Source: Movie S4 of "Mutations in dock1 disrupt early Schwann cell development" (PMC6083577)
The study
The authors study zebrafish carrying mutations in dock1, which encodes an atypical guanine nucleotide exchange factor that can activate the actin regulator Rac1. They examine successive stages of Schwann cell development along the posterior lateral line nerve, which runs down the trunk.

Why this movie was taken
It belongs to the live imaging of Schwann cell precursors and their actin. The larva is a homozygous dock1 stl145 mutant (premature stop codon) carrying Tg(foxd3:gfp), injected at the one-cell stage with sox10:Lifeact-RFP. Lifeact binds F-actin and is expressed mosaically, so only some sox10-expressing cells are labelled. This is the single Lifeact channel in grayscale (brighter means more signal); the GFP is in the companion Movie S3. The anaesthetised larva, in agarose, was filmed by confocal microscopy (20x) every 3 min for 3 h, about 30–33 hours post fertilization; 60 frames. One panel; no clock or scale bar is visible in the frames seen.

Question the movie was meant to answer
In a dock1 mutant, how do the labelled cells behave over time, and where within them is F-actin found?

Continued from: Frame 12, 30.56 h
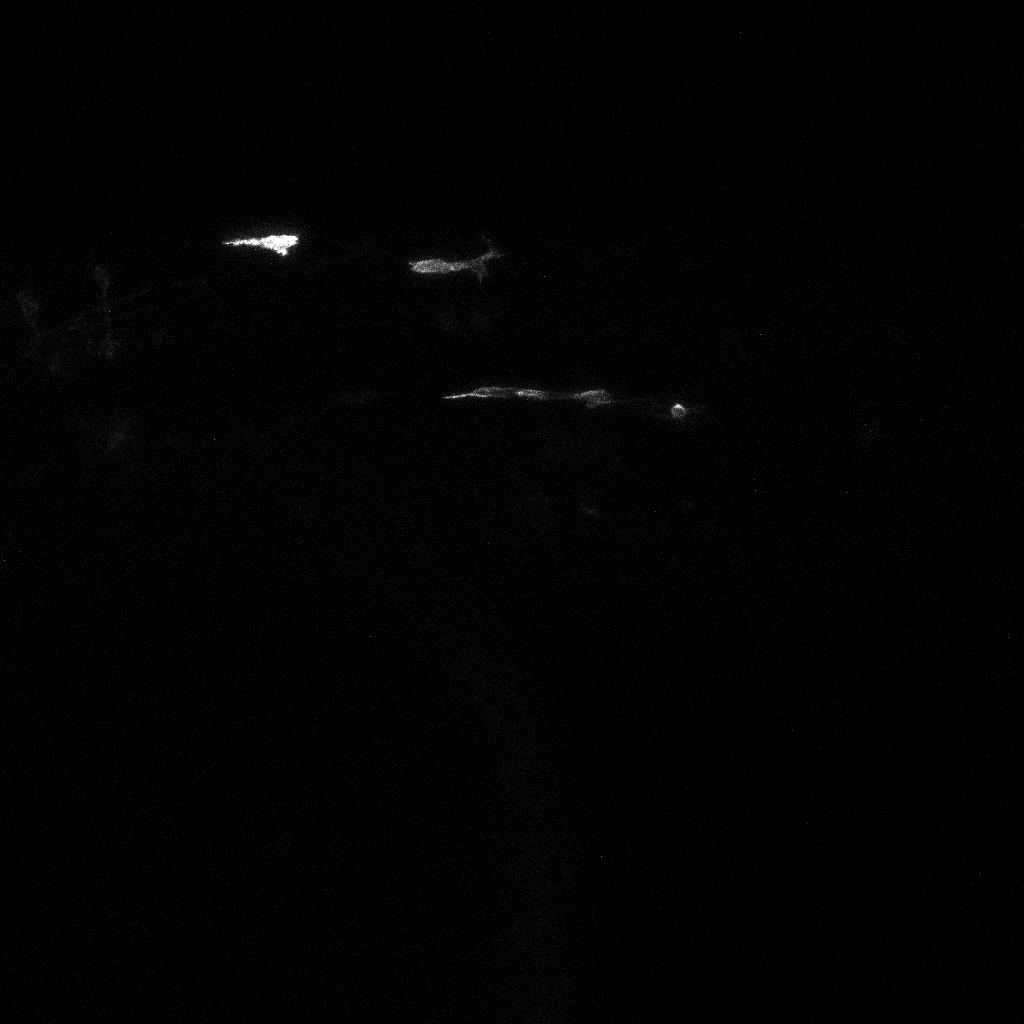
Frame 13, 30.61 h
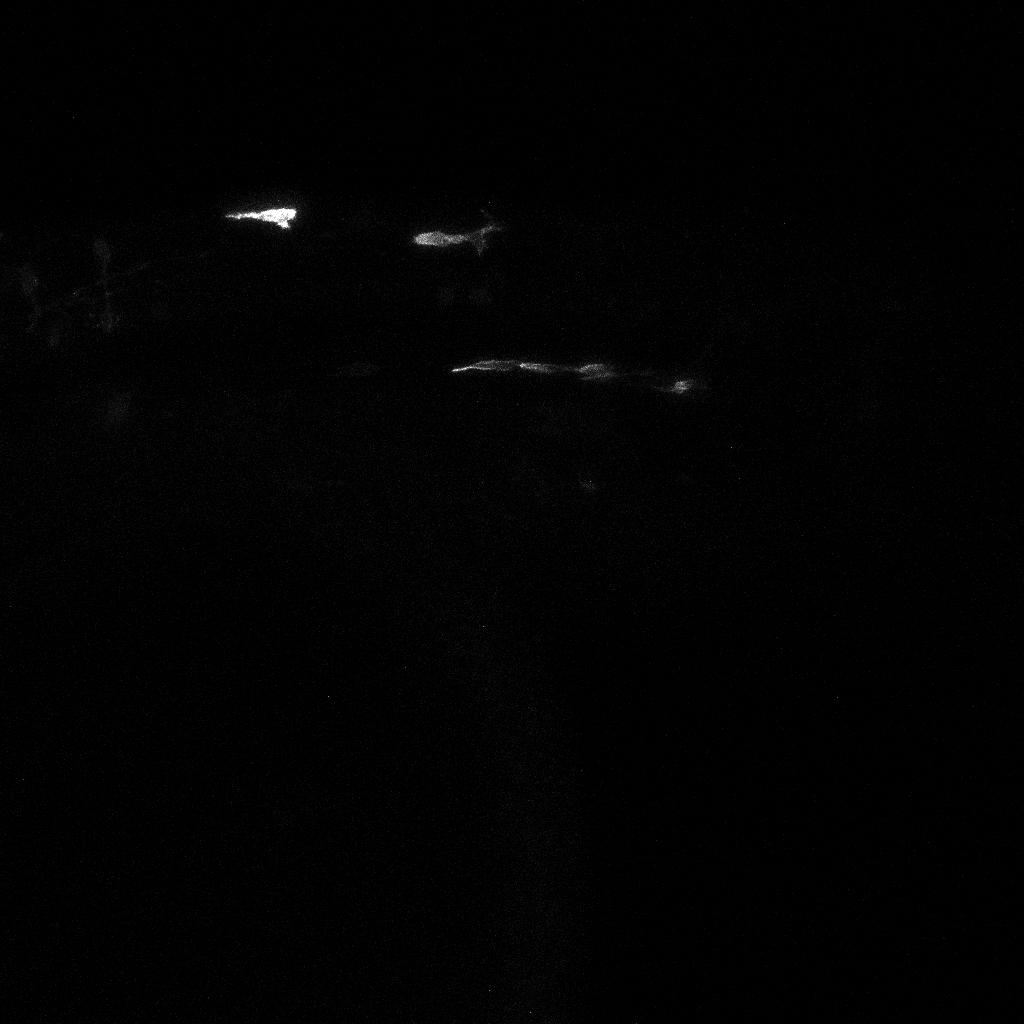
The anchored cell at the back of the row makes the clearest move, giving up more of its tail in this *dock1* mutant. The larva drifts dorsally, but fixed spots keep their place along the nerve axis. The tail tip creeps tailward while the front of the cell barely moves, so its thin, actin-lined process shortens. Gradual adhesion turnover under tension would explain this slow slide, which strengthens the earlier reading of tail release.

The cell ahead lengthens slightly at its front, with F-actin densest at its rear tip, near the follower's front. The next cell again brings up its rear more than its front, becoming a short spindle with a bright rear-dorsal edge.

The last cell nearly pauses. Its tight ring loosens into an angular patch with a dim lobe still ahead, so the knot was brief. That fits cortical relaxation and argues further against rounding for division, although the drift may also have changed the focal plane.

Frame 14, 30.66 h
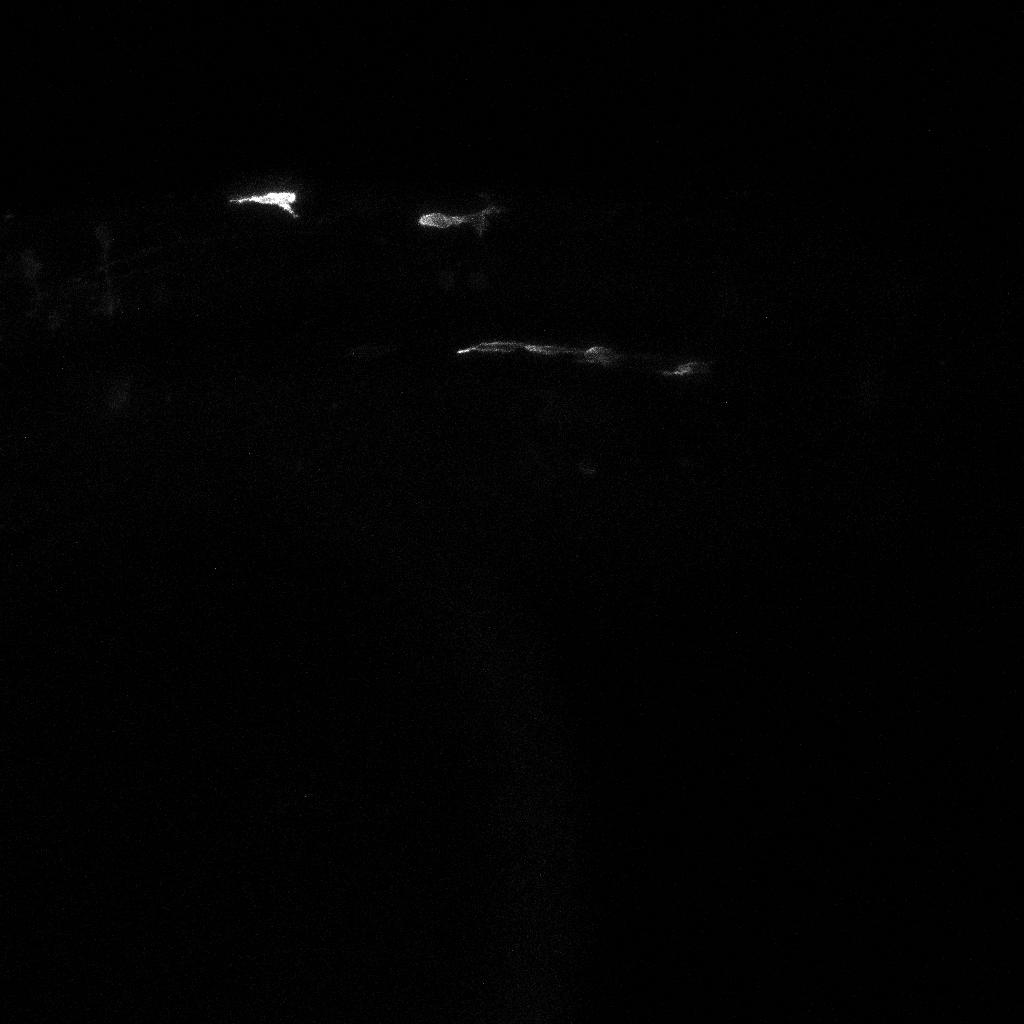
The anchored cell at the back of the row keeps reeling in its tail in this *dock1* mutant, now with its body moving as well. The larva drifts dorsally, but fixed spots hold their place along the nerve axis. The tail tip and the junction with the cell ahead both advance a similar small step. The thin process shortens into a brief, F-actin-rich tip as the cell's two edges open behind it. Contraction at the tip as adhesions turn over would explain this, though neither is labelled.

The third cell again brings up its rear with little gain in front, rounding beneath a rear-dorsal F-actin arch. The last cell barely advances. Its angular patch stretches into an oblique spindle with actin along a rear-ventral process, where only a faint trace lay before, so the knot has relaxed. That is further evidence against rounding for division.

The brightest dorsal cell lengthens a thin ventral process, so protrusion off the row also continues without normal Dock1.

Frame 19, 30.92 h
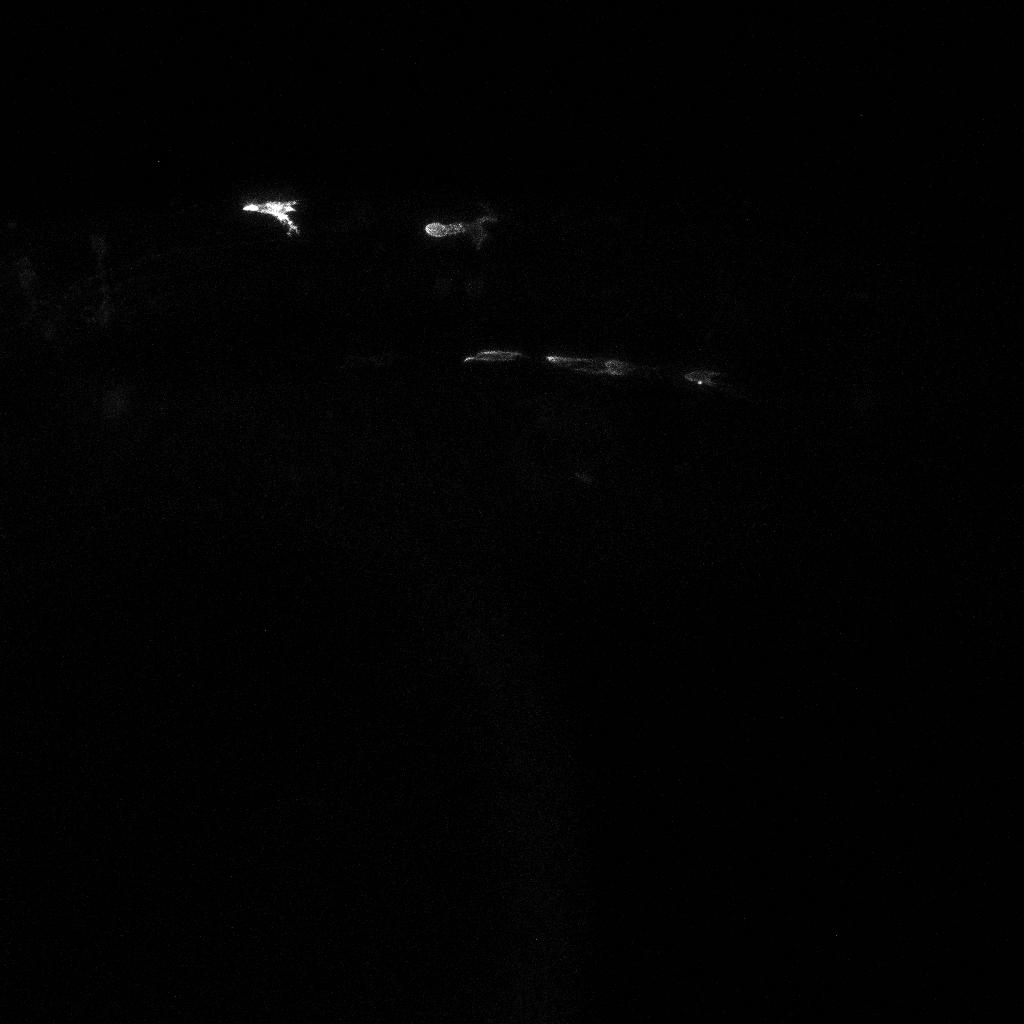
A gap opens in the row as the second precursor frees itself from the cell behind, confirming that the crossing outlines were two cells. Fixed spots shift slightly headward, so tailward movement is real. The pair's junction creeps forward at first. In the last few minutes the follower's front draws back while the second cell's actin-rich rear moves on, as if a contact or overlap under tension let go. The follower's tail tip has gained only slightly, so it shortens.

The last cell, nearly paused before, retracts its rear-ventral process in one quick step, gathering F-actin into a rear knob. This shrinks to a point that persists on the ventral edge as the cell creeps forward, fitting contraction and detachment, though neither is labelled.

The third cell loses its rear-dorsal arch and overlaps the second's front. The brightest dorsal cell extends a ventral branch while withdrawing its headward process. Such remodelling therefore continues in this *dock1* mutant, with neighbours advancing independently.

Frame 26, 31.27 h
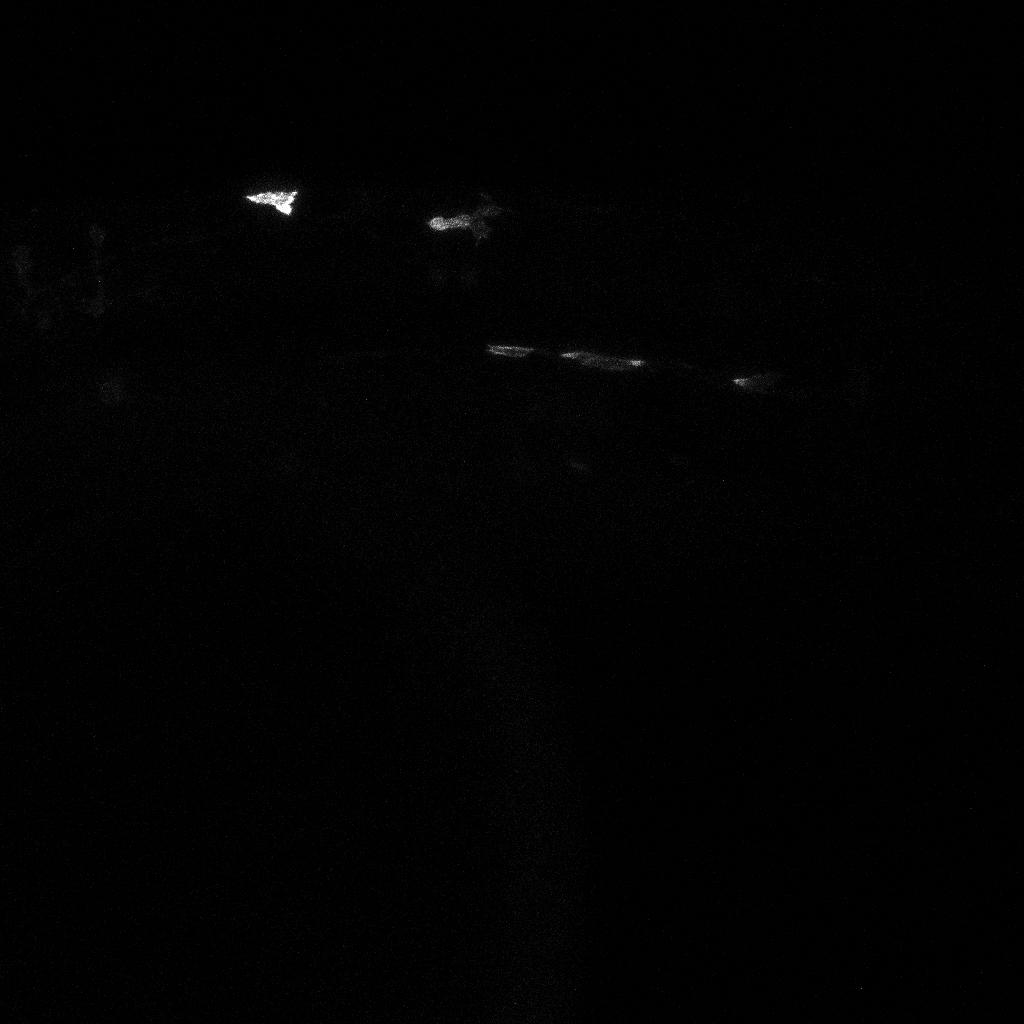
The last precursor goes through a full contraction-and-release cycle and then migrates steadily in this *dock1* mutant. Its cup collapses within minutes into one intense F-actin knot at the rear, with a faint process still ahead. The knot then opens into a wedge, with F-actin densest at the pointed rear and a dim body fanning tailward. After that the rear advances by similar steps, widening the gap to the third cell, while fixed spots shift slightly headward. No division follows the collapse. Myosin-driven rear contraction could push cell contents forward, but myosin is unlabelled.

The follower finally frees its tail: the pointed tip becomes a blunt end with two parallel actin edges, and advances about twice as far as the front. The second cell's rear stays nearly anchored until a late step. It and the third cell now overlap in one long outline. The third cell's F-actin patch, which can be followed forward from its earlier rear arch, moves up and tightens into a bright spot at the far end of that outline, so the spot is probably the third cell's own rear F-actin, although overlapping cortices could add to it.

The brightest dorsal cell withdraws its ventral branch and becomes a compact triangle, so that protrusion was temporary.

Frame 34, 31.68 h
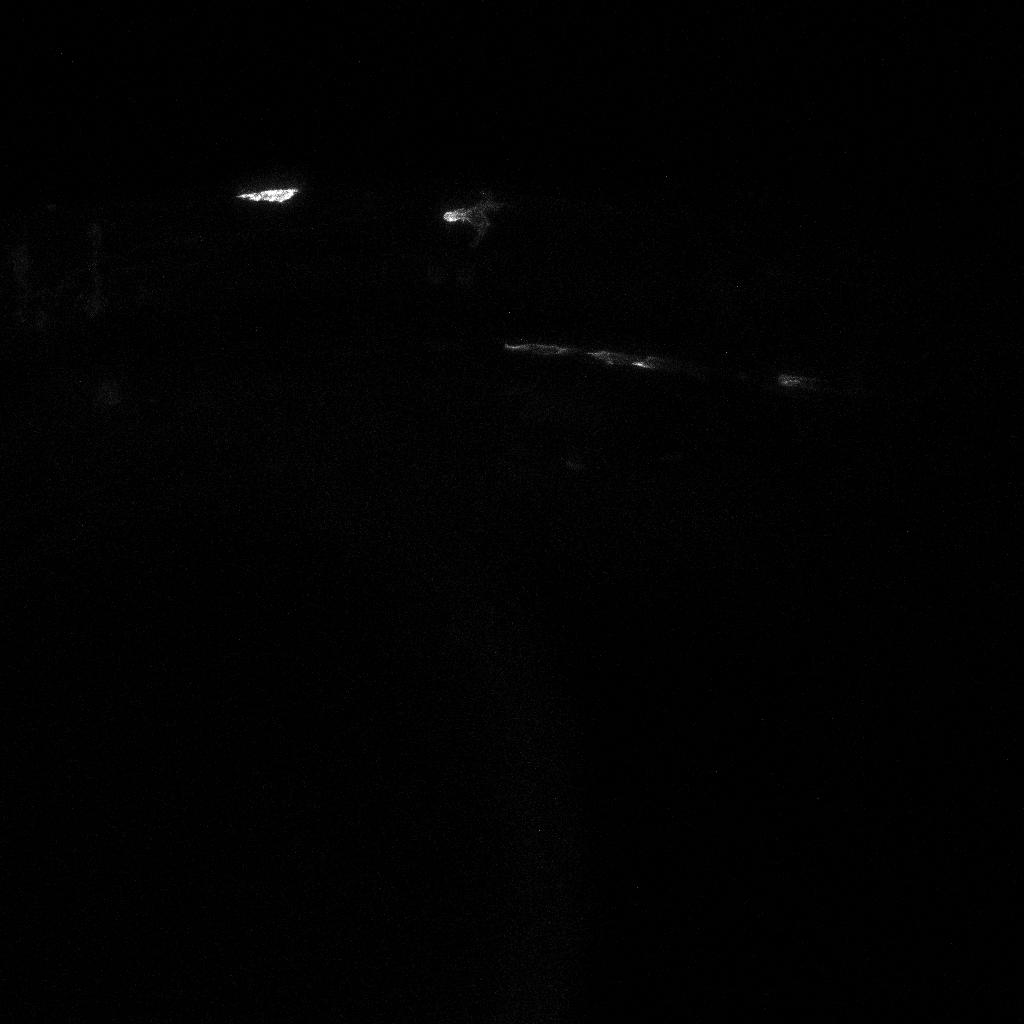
The precursors keep migrating tailward in this *dock1* mutant, and the follower now advances by protruding first. Its front lunges within minutes toward the second cell, then nearly stops while the rear catches up gradually. The cell ends longer, with a thin, actin-lined tail.

The second cell steadily brings up its rear. The third cell's bright spot first slips headward for about 18 minutes, then advances again as an intense ventral patch, with a dim body spreading ahead of it, the same dense-rear, dim-front arrangement as the last cell. Behind the follower, the faint labelled signal, earlier a single cell, now lies in two separate dim spindles; a division and a second overlapping cell are both possible.

The last cell travels farthest. Its pointed rear broadens into a cup, draws into a ventral hook, then condenses into a compact patch behind a faint front, while fixed spots shift slightly headward. This fits another cycle of rear contraction and release, although myosin and adhesions are unlabelled.

The brightest dorsal cell flattens into a spindle, while its neighbour draws up its bright headward end and lengthens a ventral process.

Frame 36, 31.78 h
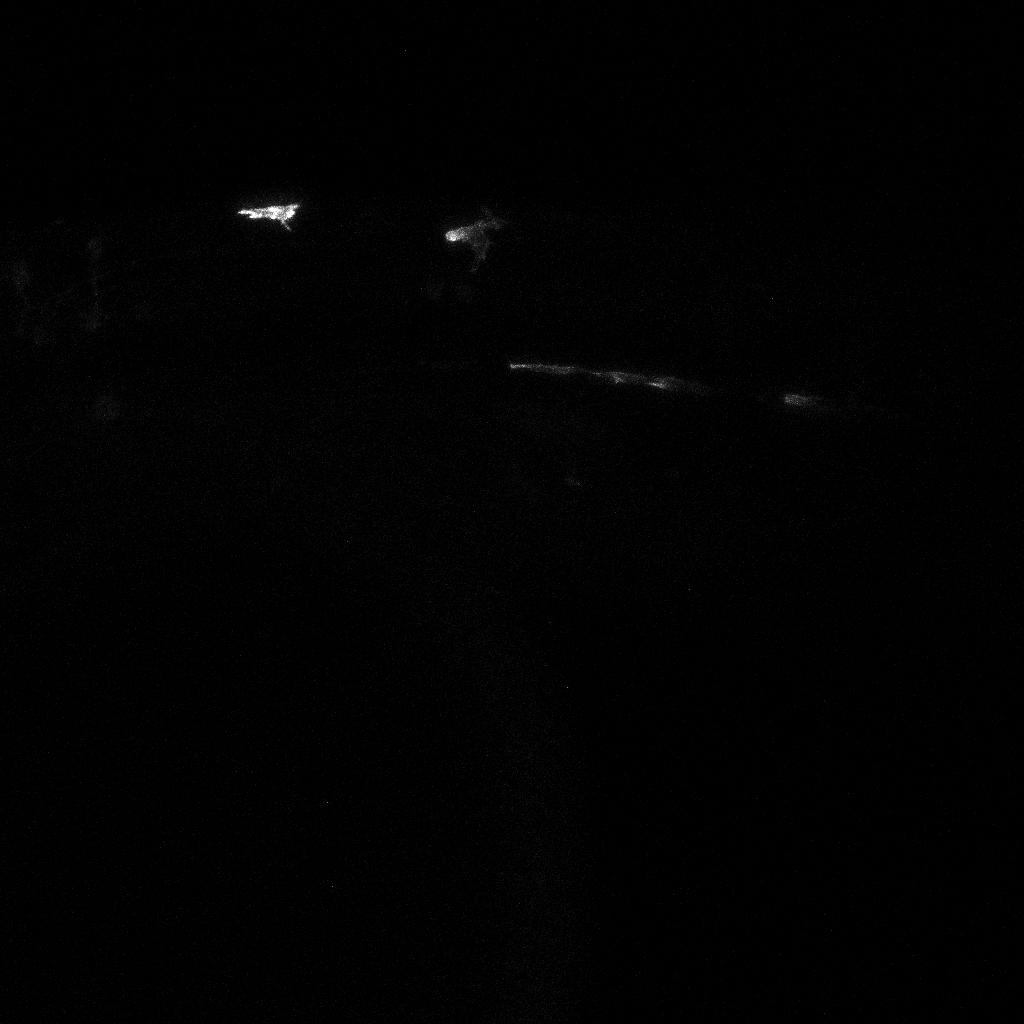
The precursors bring up their rears almost together in this *dock1* mutant, with most of the gain in the last three minutes. The larva drifts ventrally, but fixed spots and the dorsal cells barely shift along the nerve axis, so the tailward steps are the cells' own.

The third cell moves most. Its dense ventral patch first spreads into a forked edge, then steps tailward as F-actin condenses again at the rear of a dim body. This repeat of the last cell's arrangement supports reading the patch as the third cell's rear. The second cell's ventral F-actin spot also slides forward, ahead of a thinning tail.

The follower's tail tip brightens and creeps up while its front holds, consistent with tension pulling against gradually releasing adhesions. The last cell advances a small step behind a blunt, actin-rich rear. Myosin and adhesions remain unlabelled.

The brightest dorsal cell grows a new, short ventral process, so protrusion off the row resumes.

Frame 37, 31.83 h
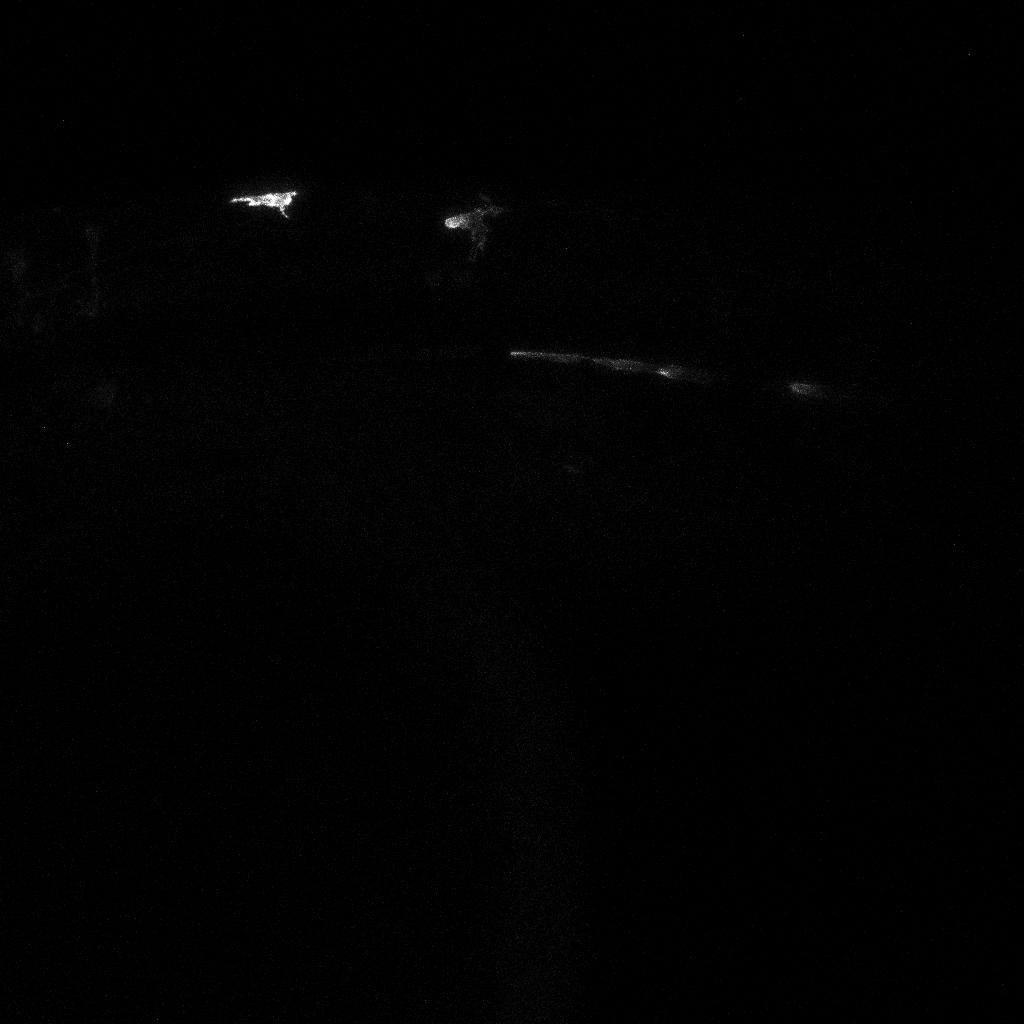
The two leading precursors keep drawing up their rears in this *dock1* mutant, while the follower's tail holds fast. The larva drifts dorsally, but fixed spots keep their place along the nerve axis or shift slightly headward, so the tailward steps are real.

In the third cell, the oblique rear patch tightens into a compact F-actin knot as its rear moves up, with the dim body still ahead. The last cell's rear gains a similar small step and turns from blunt to rounded, with F-actin along its edges. Local rear contraction with adhesion release would explain both, though neither is labelled.

The second cell loses its ventral F-actin spot and becomes a smoother spindle with little clear advance, so that gathering was brief. The follower's bright tail tip stays put while its body appears to edge forward, drawing out the thin tail. Tension is probably building against a persistent attachment. Neighbours therefore still contract and release on their own schedules without normal Dock1.

